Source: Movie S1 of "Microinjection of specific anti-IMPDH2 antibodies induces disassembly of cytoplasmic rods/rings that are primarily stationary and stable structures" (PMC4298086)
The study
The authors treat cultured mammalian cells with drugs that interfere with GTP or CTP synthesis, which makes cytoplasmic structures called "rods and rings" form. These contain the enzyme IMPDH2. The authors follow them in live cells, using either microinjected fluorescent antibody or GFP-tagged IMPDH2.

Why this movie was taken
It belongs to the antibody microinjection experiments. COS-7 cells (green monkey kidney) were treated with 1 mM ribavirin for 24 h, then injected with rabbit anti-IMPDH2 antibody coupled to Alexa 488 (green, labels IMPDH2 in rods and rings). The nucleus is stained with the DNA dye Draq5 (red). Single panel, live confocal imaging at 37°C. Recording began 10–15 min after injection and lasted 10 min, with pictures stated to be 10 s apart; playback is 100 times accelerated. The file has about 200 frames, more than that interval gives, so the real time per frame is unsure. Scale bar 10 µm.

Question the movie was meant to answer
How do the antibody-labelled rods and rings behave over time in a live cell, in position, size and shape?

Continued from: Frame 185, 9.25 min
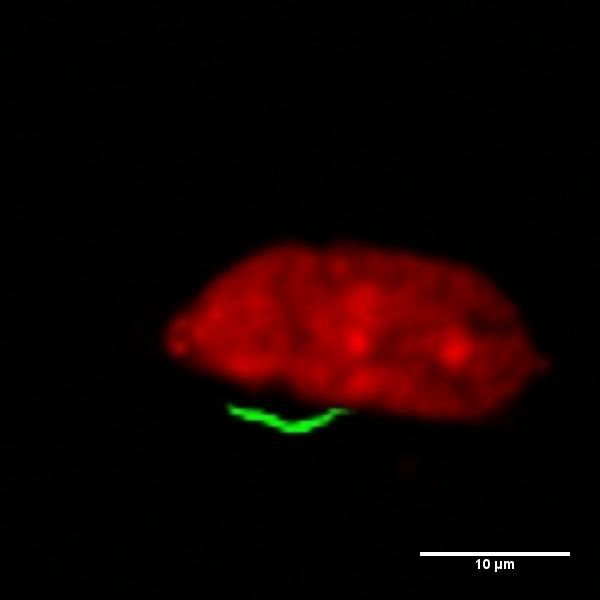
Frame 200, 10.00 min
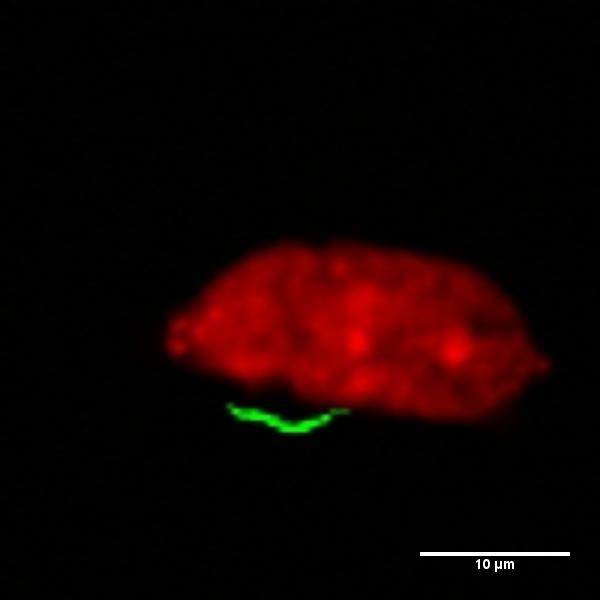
The IMPDH2 rod ends the recording as one bent bundle beside the nucleus, with no visible transport or closing into a ring and no complete break, but with less label than at any earlier stage. Counting its faintest parts it spans about 8.5 µm, yet the strongly labelled core is only about 7 µm, against about 9 µm at 2.21 min. The free end stays thin and becomes slightly uneven. At the taper, label shortens and returns repeatedly, and by 10.00 min a faint segment is nearly separate and stops somewhat short of the furthest earlier reach. The segment may be a defocused taper or the start of a fragment. In companion recordings ribavirin- and mycophenolic acid-induced rods thin and then break up after the same antibody injection, so slow disassembly here is plausible though unproven; focus and bleaching may share in the loss. A stable outline would not exclude turnover, since bleached cytoophidia induced by another drug regain IMPDH2 label (PMC6220823).

The short IMPDH2 piece has now been missing for almost three minutes, longer than its earlier fadings, so my preference for height change is weaker; bleaching or disassembly remains possible.

The nuclear knob and opposite bump persist, the bump still strengthening slightly, and the chromatin pattern holds, consistent with lasting lobes or blebs. The faint cytoplasmic Draq5 speck only flickers.

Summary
Ribavirin blocks IMPDH2, the rate-limiting enzyme of guanine nucleotide synthesis. Other work shows that IMPDH2 octamers then stack into filaments that bundle into rods and rings and resist feedback inhibition by GTP (PMC7018514). This COS-7 cell starts with one bent rod beside the nucleus and a short piece on the nucleus's other side; no ring appears. The rod stays a single bundle for the whole recording, but its label is not constant. It rises by about a third from 0.40 to 2.16 min, as the tapered tip fills in and the rod looks broader, then falls slowly by about a third by 10.00 min. The short piece fades and recovers repeatedly, with lower peaks after about 2.5 min, and is lost from about 7.14 min. Rod and nucleus shift together by about 0.8–0.9 µm overall. Draq5 evens out across the nucleus by about 2.9 min, with abrupt gains at 2.2–2.4 and 6.4–7.1 min that bleaching cannot explain. A knob becomes clear at one nuclear pole by 6.53 min, and a bump at the other by 9.25 min.

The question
The movie answers this partly. Position is clearest: the rod keeps its place relative to the nucleus (0.00, 2.21, 6.13 and 10.00 min), and the shared drift gives no sign of transport. Shape is fairly clear too: the single bend persists, with no complete break or ring closure. Size is less certain. The visible rod spans about 8 µm at first, roughly 9–9.5 µm at 2.21 min and about 8.5 µm at the end, when its strongly labelled core has shortened to about 7 µm. The early gain comes largely from the faint tip and probably reflects focus. The later loss is stronger at both ends than in the middle, so uniform bleaching alone does not explain it; defocus of the ends or disassembly could. The antibody matters here: in companion recordings it is followed by rods shrinking and fragmenting, whereas a GFP-IMPDH2 rod without antibody keeps its size and shape. One cell, one optical plane and uncertain timing limit the answer.

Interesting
The rod bends around a shallow nuclear indentation, with its concave side toward it, in every frame shown. An unlabelled perinuclear structure might hold both in shape, or the match may be chance. Earlier work found no association of rods with centrosomes and no dependence on the Golgi (PMC3248424), so those are weak candidates. The geometry is clear, the cause a guess. Staining for lamin and perinuclear organelles, and microtubule depolymerisation, would test it.

Small Draq5-stained projections become visible at both nuclear poles and persist. They could be blebs caused by injection, ribavirin, dye or light, or existing lobes entering focus. A diffuse Draq5 glow already lay beyond the knob's pole at 0.15–0.40 min, which hints at an existing lobe there, although glare from a saturated pole could also cause it; the other bump brightens and extends steadily, as a growing bleb would. I am fairly confident of the projections, not of their formation. Z-stacks with labelled lamin in uninjected and untreated controls would separate these.

The rod slims and the short piece vanishes while the main rod persists. In a companion ribavirin-treated cell the thin pieces also disappear first, while thicker rods shorten or break, so this cell may show an earlier or slower stage of the same antibody-driven disassembly. Confidence is low because bleaching or focus could contribute. Z-stacks at low light in GFP-IMPDH2 cells injected with anti-IMPDH2 or control antibody would measure the loss directly.

